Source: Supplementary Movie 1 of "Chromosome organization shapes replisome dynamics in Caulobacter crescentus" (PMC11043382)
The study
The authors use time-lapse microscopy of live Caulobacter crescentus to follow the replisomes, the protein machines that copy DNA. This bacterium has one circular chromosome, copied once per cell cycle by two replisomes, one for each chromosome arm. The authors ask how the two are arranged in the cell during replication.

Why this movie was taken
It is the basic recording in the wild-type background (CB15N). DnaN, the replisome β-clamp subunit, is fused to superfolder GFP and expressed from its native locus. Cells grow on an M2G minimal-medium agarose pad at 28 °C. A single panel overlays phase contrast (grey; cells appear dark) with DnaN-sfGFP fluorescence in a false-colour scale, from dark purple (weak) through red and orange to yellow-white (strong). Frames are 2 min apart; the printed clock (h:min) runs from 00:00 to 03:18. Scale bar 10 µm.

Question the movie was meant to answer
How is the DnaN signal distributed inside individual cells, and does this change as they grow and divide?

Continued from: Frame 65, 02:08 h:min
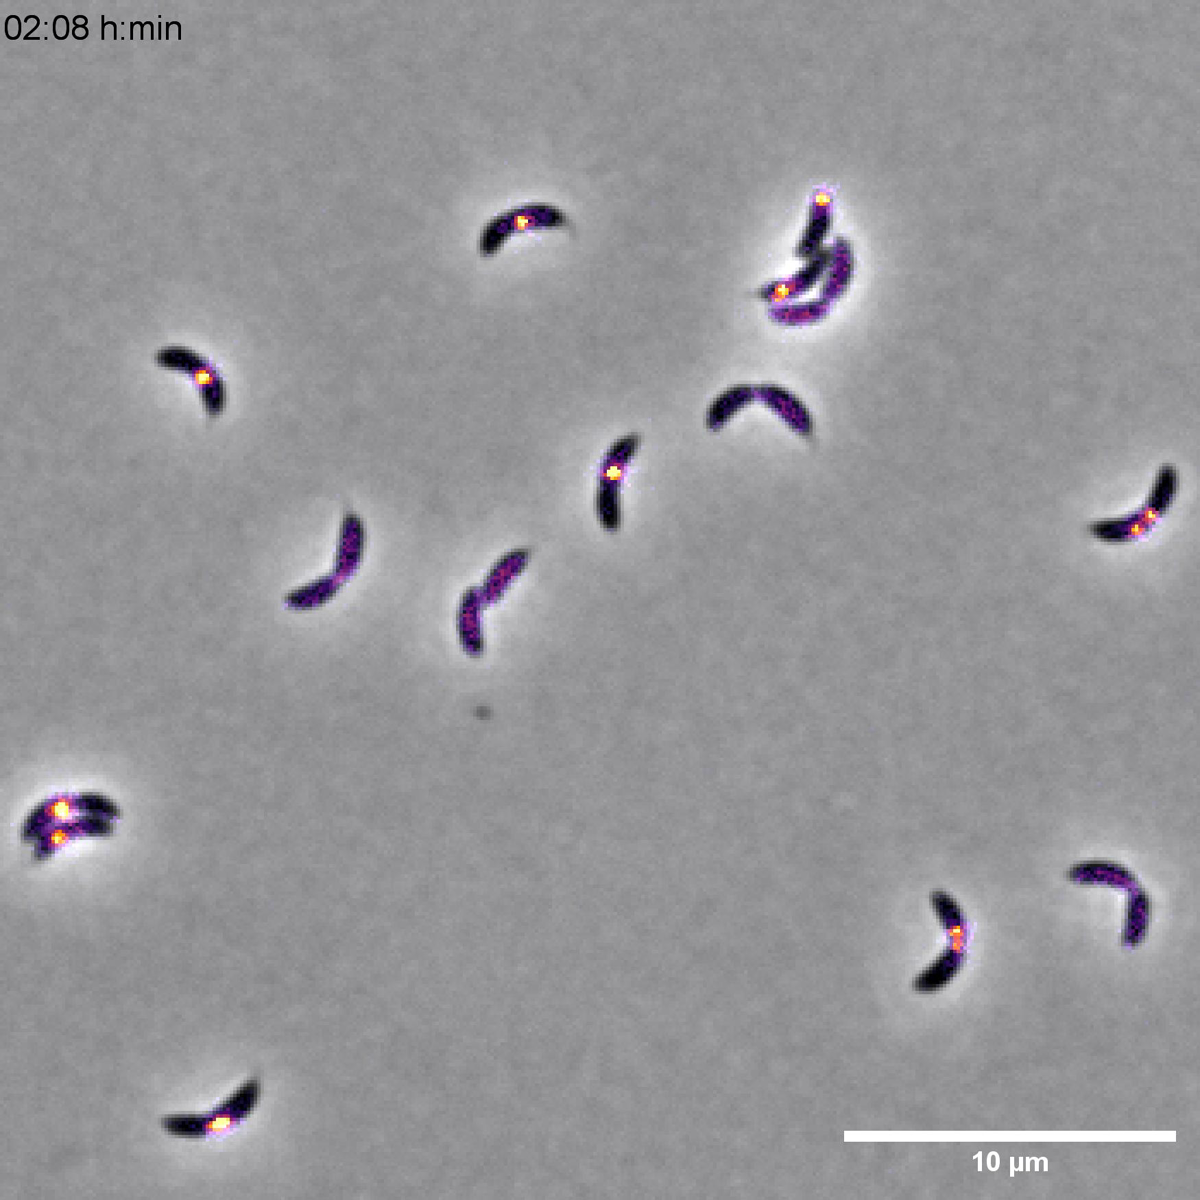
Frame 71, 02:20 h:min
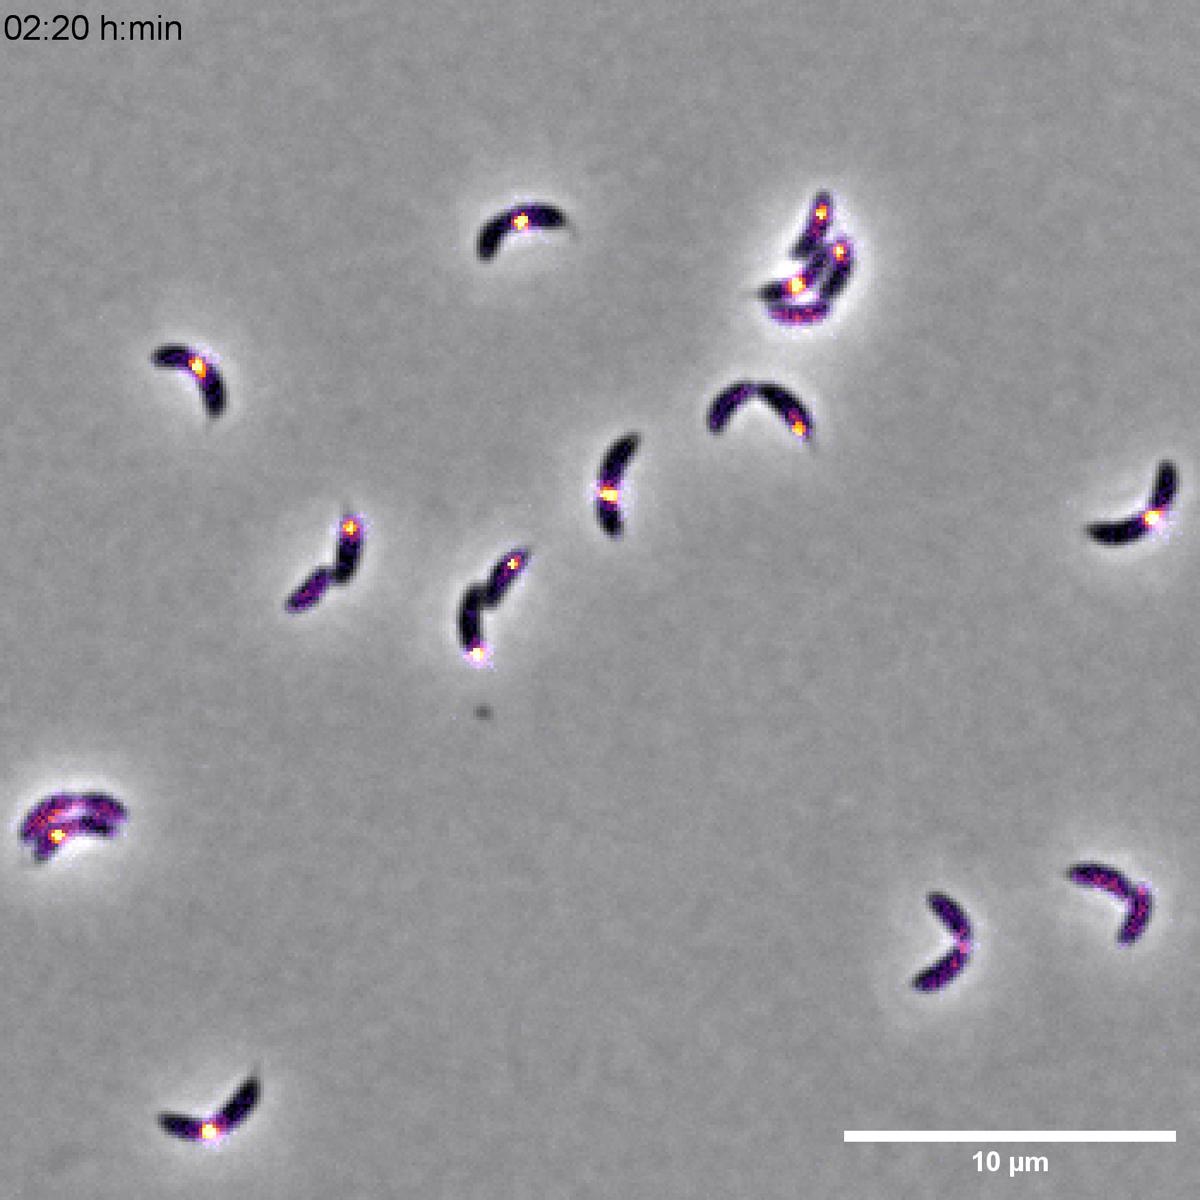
Replication now restarts in the divided cells, usually in one daughter first. Five daughters concentrate DnaN near their outer pole, away from the division site, as their bodies dim: one in the lower cell of the upper-right pair (faint at 02:10, bright by 02:12), both from the pinching cell (02:16 and 02:20), and one each from the horizontal (02:18) and left-central (02:20) cells. Siblings that stay diffuse show that their cytoplasm is separate. Faint stalk-like tips at several early-focal poles suggest stalked daughters start first. Yet the pinching cell's daughters differ by only about 4 min, against 24 min in the first pair, so a simple sibling delay is not fixed; initiation probably depends on each daughter's CtrA and DnaA state.

Two more cells finish replication: the upper far-left cell and the lower-right-central cell lose their foci by about 02:14, the latter after its signal compacts near mid-cell. In the right-hand cell, the two replisome spots rejoin, and the central cell's focus moves to mid-cell, perhaps approaching termination.

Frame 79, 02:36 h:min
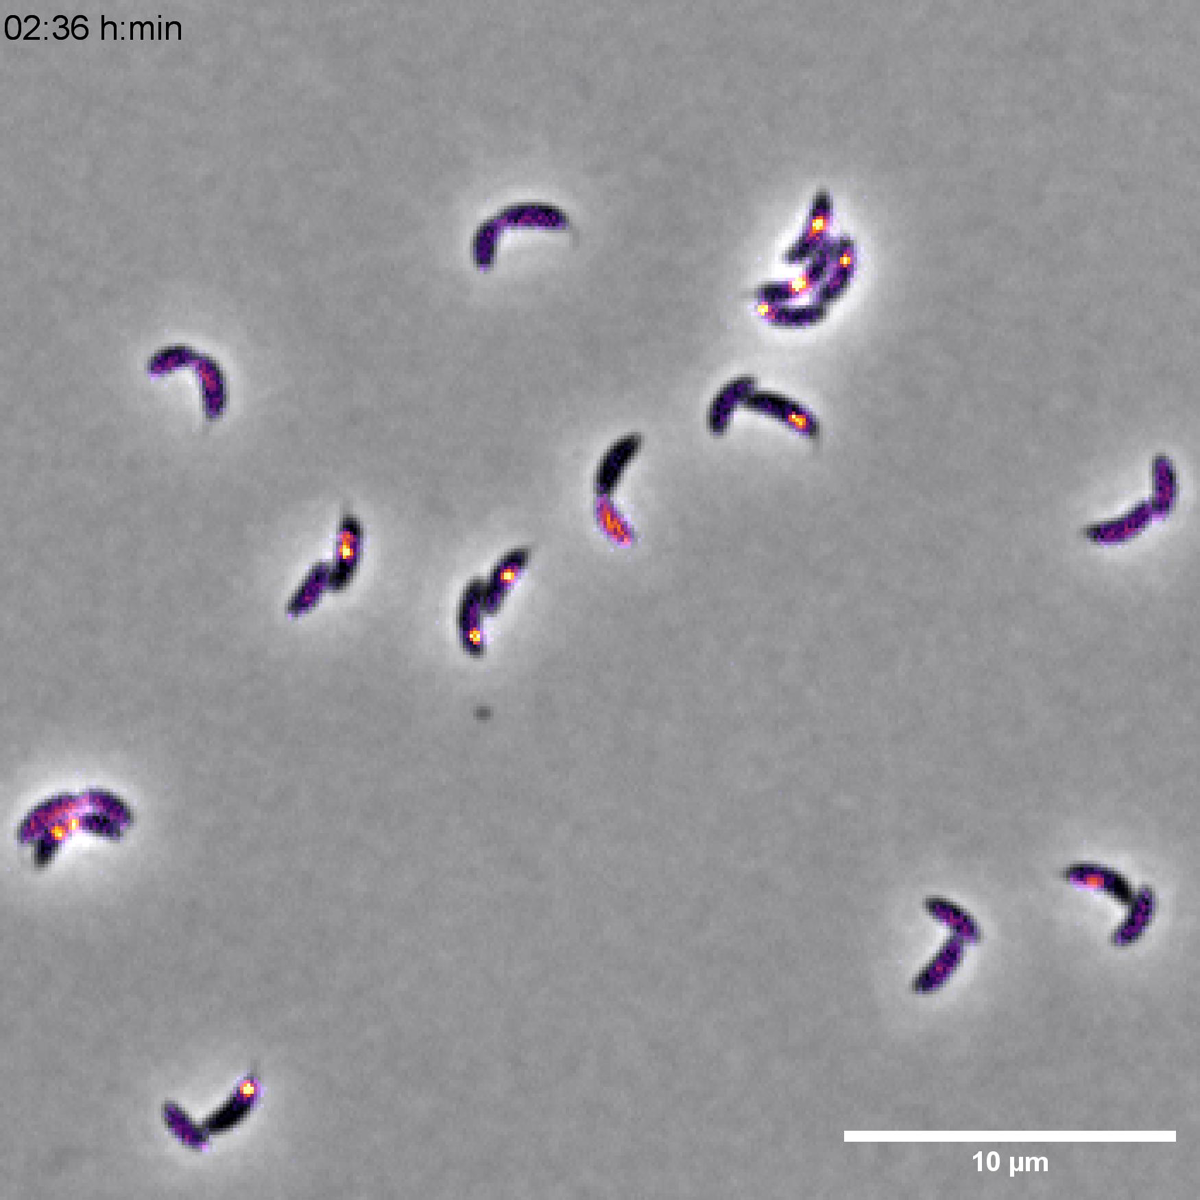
The central cell shows that clamp unloading can come after the daughters' cytoplasm separates. Its DnaN focus moves from the constriction into the smaller half and stays compact there for about 10 min, through 02:34; by 02:36 DnaN fills only that half, leaving its sibling dim. One daughter has thus inherited nearly all the clamps, unlike the earlier pinching cell. Either the last DNA was copied after the cytoplasm sealed, or clamps lingered on finished DNA; in E. coli a loaded clamp comes off in about 3 min (PMC4284645), which slightly favours continued copying. The movie will test whether the clamp-poor daughter can start replicating.

Four more cells terminate: the right-hand and bottom-left cells are diffuse by 02:24, the upper-left by 02:28 and the top cell by 02:32. The bottom-left cell's stalk-tipped daughter forms a polar focus at 02:34, and one daughter of the lower-right curved cell does so at 02:26, both ahead of their siblings. In the upper-right cluster, the last diffuse daughter starts by 02:36, about 24 min after its sibling, matching the first pair and probably reflecting the swarmer's G1 delay. Earlier daughter foci drift inward. The lower far-left cell is still in its first round, and its focus resolves into two spots about 0.55 µm apart from 02:34, one of them near the constriction.

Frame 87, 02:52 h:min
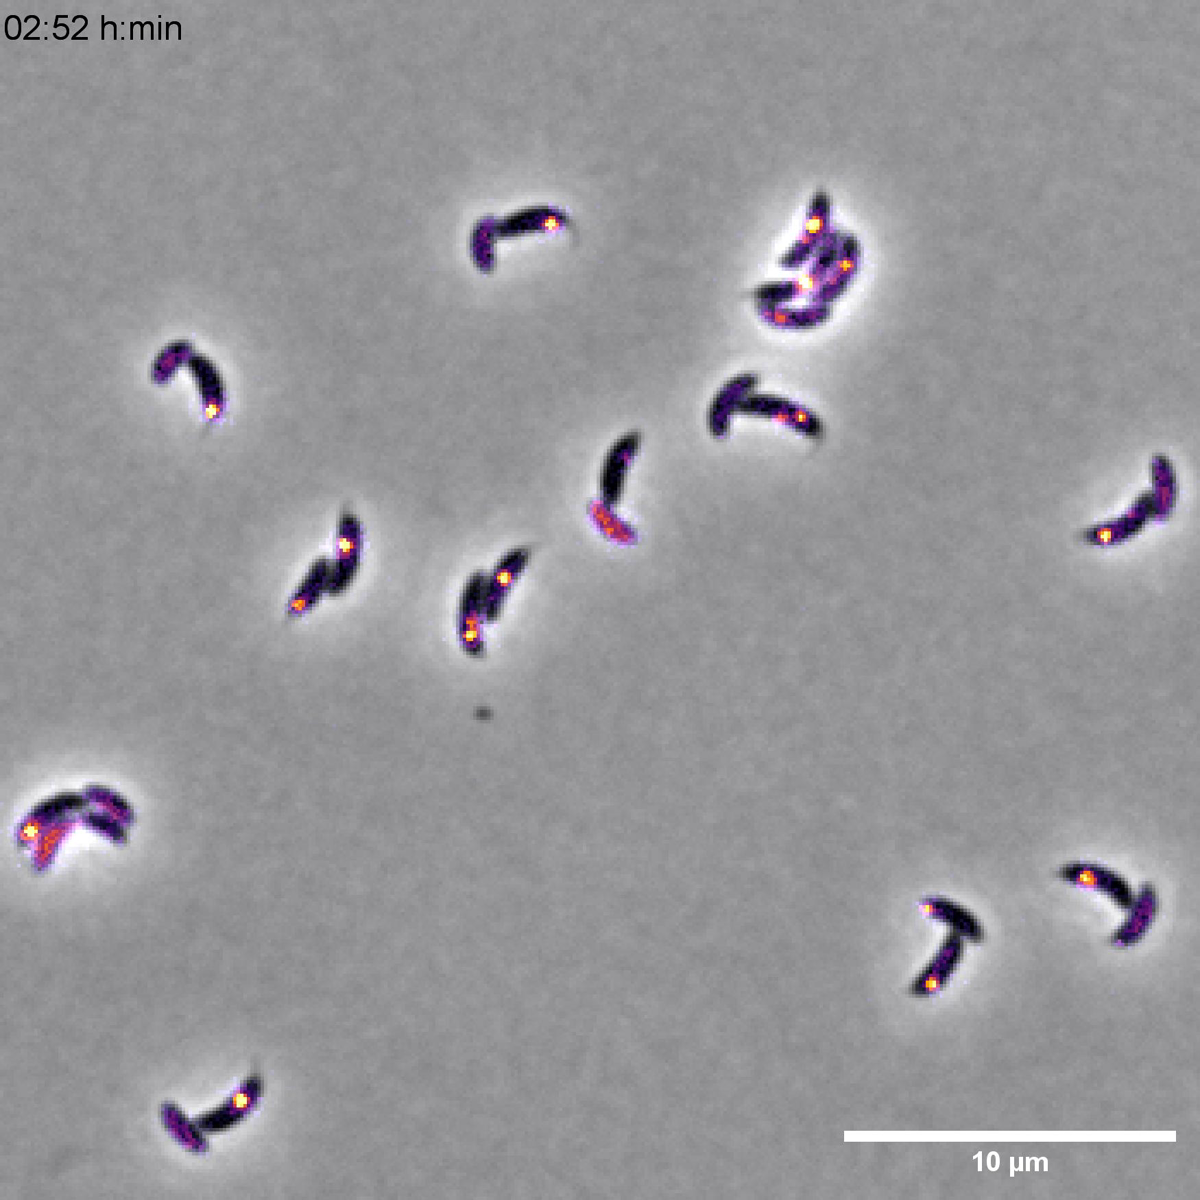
A second wave of replication spreads through the daughters. DnaN gathers near an outer pole in one daughter each of the upper far-left cell (02:38), right-hand cell (02:40), lower-right-central cell (02:40), upper-left cell (02:46) and top cell (02:50), while their siblings at first stay diffuse. About 16–18 min separate clamp dispersal from re-initiation in the right-hand, upper-left and top cells, and about 24–26 min in the other two. That span includes closing the division, so the early-starting daughter, probably the stalked one, has a short G1. In other work stalked daughters also have a brief G1, probably starting when cytokinesis completes (PMC11474046).

The left-central cell's second daughter starts by 02:42, about 22 min after its sibling, but the lower-right-central cell's second daughter follows after only 12 min, at 02:52, and the horizontal cell's late daughter is still diffuse after 34 min, so the delay varies.

The lower far-left cell repeats the unequal inheritance. Its two spots rejoin at the constriction by about 02:44 and remain until 02:50; by 02:52 DnaN fills only the half with a stalk-like tip. The central cell's clamp-poor daughter shows a faint patch near its outer pole from 02:48, perhaps scarce or newly made clamps loading. The horizontal cell's active daughter now resolves two replisomes about 0.6 µm apart.

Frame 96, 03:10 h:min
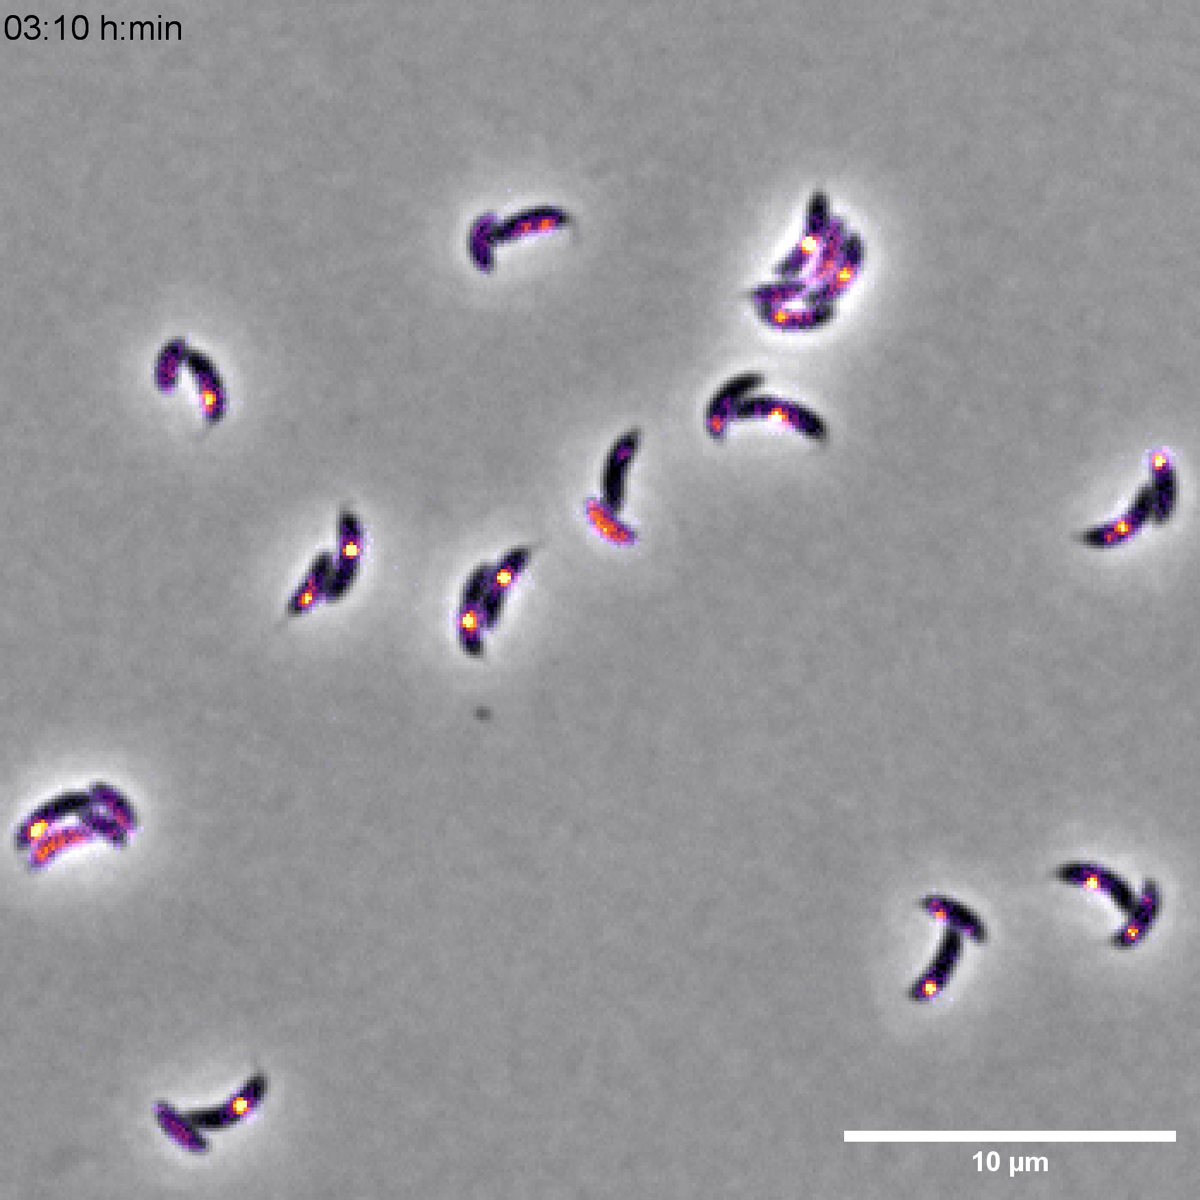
The lagging daughters are now starting to replicate, while one cell in the upper-right cluster completes a second round. DnaN gathers at the outer pole in the horizontal cell's late daughter at 02:56, the lower-right curved cell's at 02:58 and the right-hand cell's at 03:08–03:10. They trail their siblings by roughly 38, 32 and 28 min, so the probable swarmer G1 is variable and often longer than in the first pair. In other work single swarmer cells spent anywhere from 4.5 to 90 min in G1 (PMC11474046).

In the cluster, a focus between two touching halves is present at 03:00 and gone at 03:02, and DnaN then fills both sides, as expected for unloading near mid-cell before the cytoplasm seals. This is probably the daughter that restarted near 01:44, implying a round of just under 80 min, at the short end of the roughly 80–125 min that first rounds took here, although crowding makes its lineage uncertain.

The central cell's clamp-rich half and its far-left counterpart remain diffuse, so abundant clamps do not themselves trigger initiation. The clamp-poor sibling keeps only a weak polar patch. The top cell's replisomes resolve into two spots by 03:08, whereas the horizontal cell's rejoin nearer mid-cell.

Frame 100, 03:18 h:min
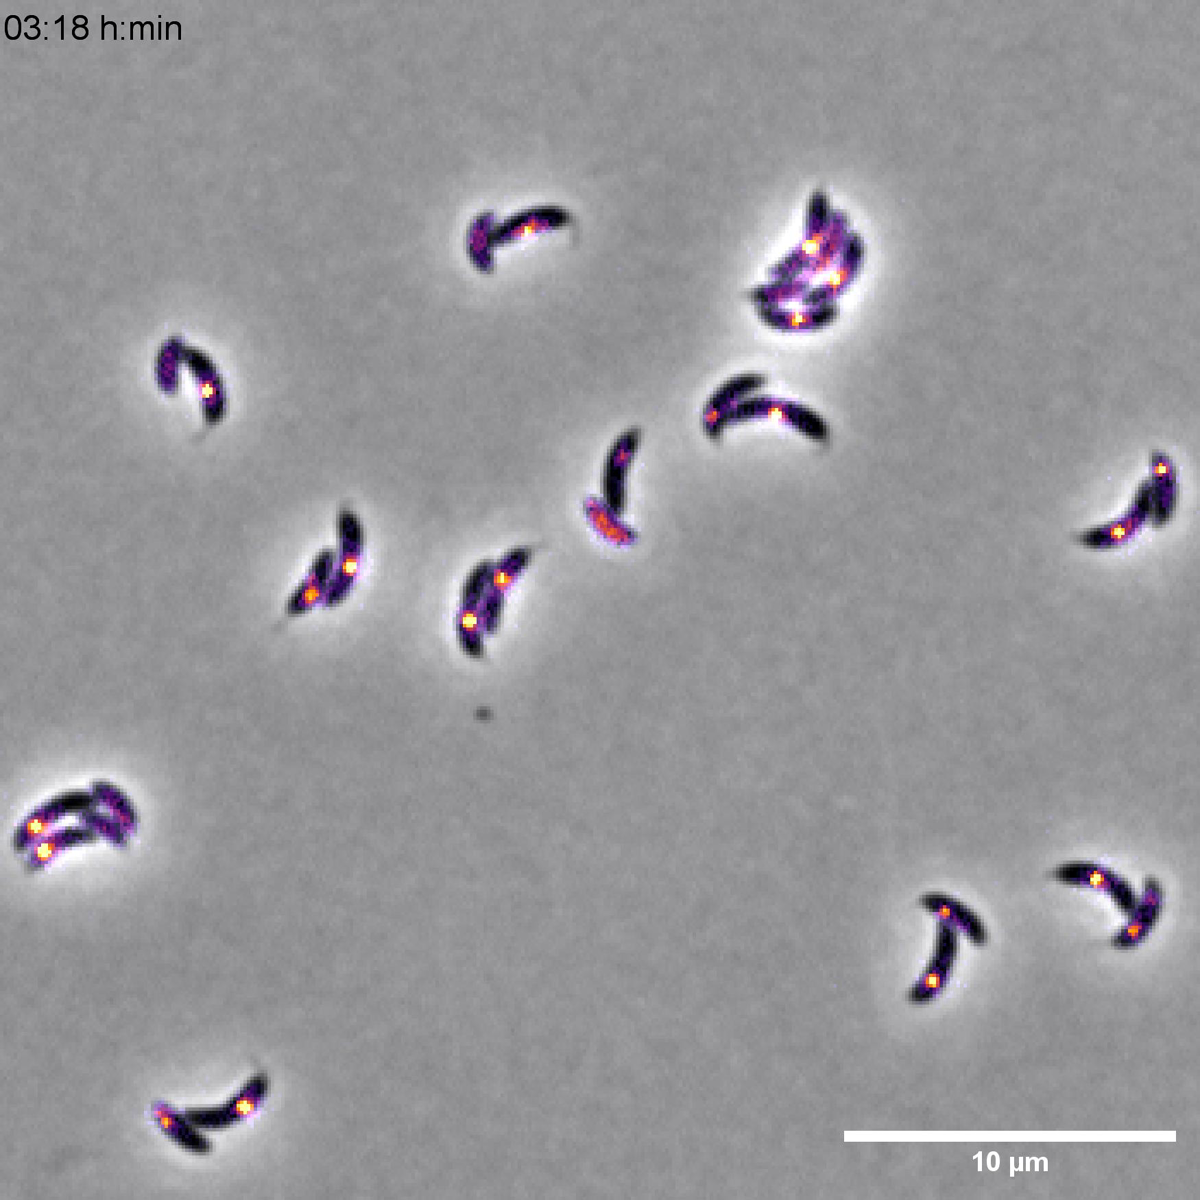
The far-left daughter that inherited most of the clamps now starts replicating. Its DnaN is diffuse at 03:10, gathers near its outer pole by 03:12 and forms a bright focus by 03:14 as its body dims. That is about 20 min after its clamps dispersed, so even a large free pool waited for an initiation signal, then was rapidly recruited, probably including clamps loaded repeatedly on the lagging strand. This daughter carries a stalk-like tip, and its wait is like that of other early-starting daughters.

The central clamp-rich half stays diffuse. It is the smaller half, away from the tapered, probably stalked pole, so it may be a swarmer still in G1. Its clamp-poor sibling's patch is only slightly stronger, so that cell's replication remains uncertain.

The bottom-left late daughter forms a focus near its outer pole by 03:16–03:18, over 40 min behind its sibling, the longest lag yet and probably an extended swarmer G1. Late daughters of the upper far-left, upper-left and top cells are still waiting.

In the top cell, the two replisomes merge by 03:14, spread briefly at 03:16 and form one spot at 03:18. Such repeated merging and splitting suggests the replisomes usually stay close without being permanently joined.

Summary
Each Caulobacter cell alternates between free DnaN clamps in G1 and clamps gathered at replication forks. At 00:00, 13 of 14 cells are diffuse. Between 00:02 and about 01:20 they form foci, mostly near a pole, while their bodies dim, consistent with recruitment of existing clamps at a polar origin. The foci generally drift toward mid-cell, sometimes reversing, and sometimes resolve into two spots that rejoin.

The cells then grow and constrict. From 01:30 to 02:52 the first-round foci disperse, roughly 80–125 min after they formed, probably as forks meet at the terminus and clamps are unloaded. Released DnaN usually fills both halves, but in two cells it fills only one.

Daughters restart from their outer poles from about 01:42 onward, usually one before the other. The early daughter is probably the stalked cell, and in several divisions it has a visible stalk-like tip; the late one is probably a swarmer held in G1 by CtrA. By 03:18 most daughters are replicating, and one cell has probably completed a second round.

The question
The movie clearly answers how DnaN is distributed and how this changes. Signal is diffuse before replication (00:00), concentrates mostly near a pole, usually in one dominant focus, moves inward (01:18, 02:08), disperses around division (02:08), then gathers again at the daughters' outer poles (02:52, 03:18).

It only partly answers how the two replisomes are arranged. Single foci are most common, but two spots roughly 0.5–0.8 µm apart appear in many cells. Some separations last one or two frames; others are seen over about 10–18 min (upper-right cell, 01:06–01:16; lower-right-central cell, 01:44–02:02; right-hand cell, 01:54–02:10). Replisomes therefore seem to stay near each other without a permanent link. One spot could hide two closely spaced forks, however, and a second could be clamps left on copied DNA. DnaN alone does not mark each arm.

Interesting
1. Two late-starting cells (central, 02:36; lower far-left, 02:52) leave most DnaN in one half. Cytoplasmic separation may therefore precede replication completion or clamp unloading. The unequal inheritance is clear; its cause is not. Terminus labelling, a polymerase marker and photobleaching across the constriction would distinguish these.

2. Free clamps do not appear to set initiation time. The central clamp-rich daughter stays diffuse for over 40 min, whereas its far-left counterpart starts after about 20. The far-left one carries a stalk-like tip, while the central one is the smaller half away from the probable stalked pole, so cell type may explain the difference better than clamp supply. This rests on two cells. Titrating DnaN while imaging CtrA and an origin marker would test it. The central clamp-poor sibling's weak patch could be slow replication; following DNA content would tell.

3. Sibling delays range from about 4 min to over 40. The variation is clear, although stalked and swarmer identities are inferred. In other work swarmer G1 also varied widely, from 4.5 to 90 min (PMC11474046). It could reflect uneven CtrA clearance or DnaA activity, or differences in daughter size. Tracking many lineages with CtrA, stalk and size measurements would separate these.

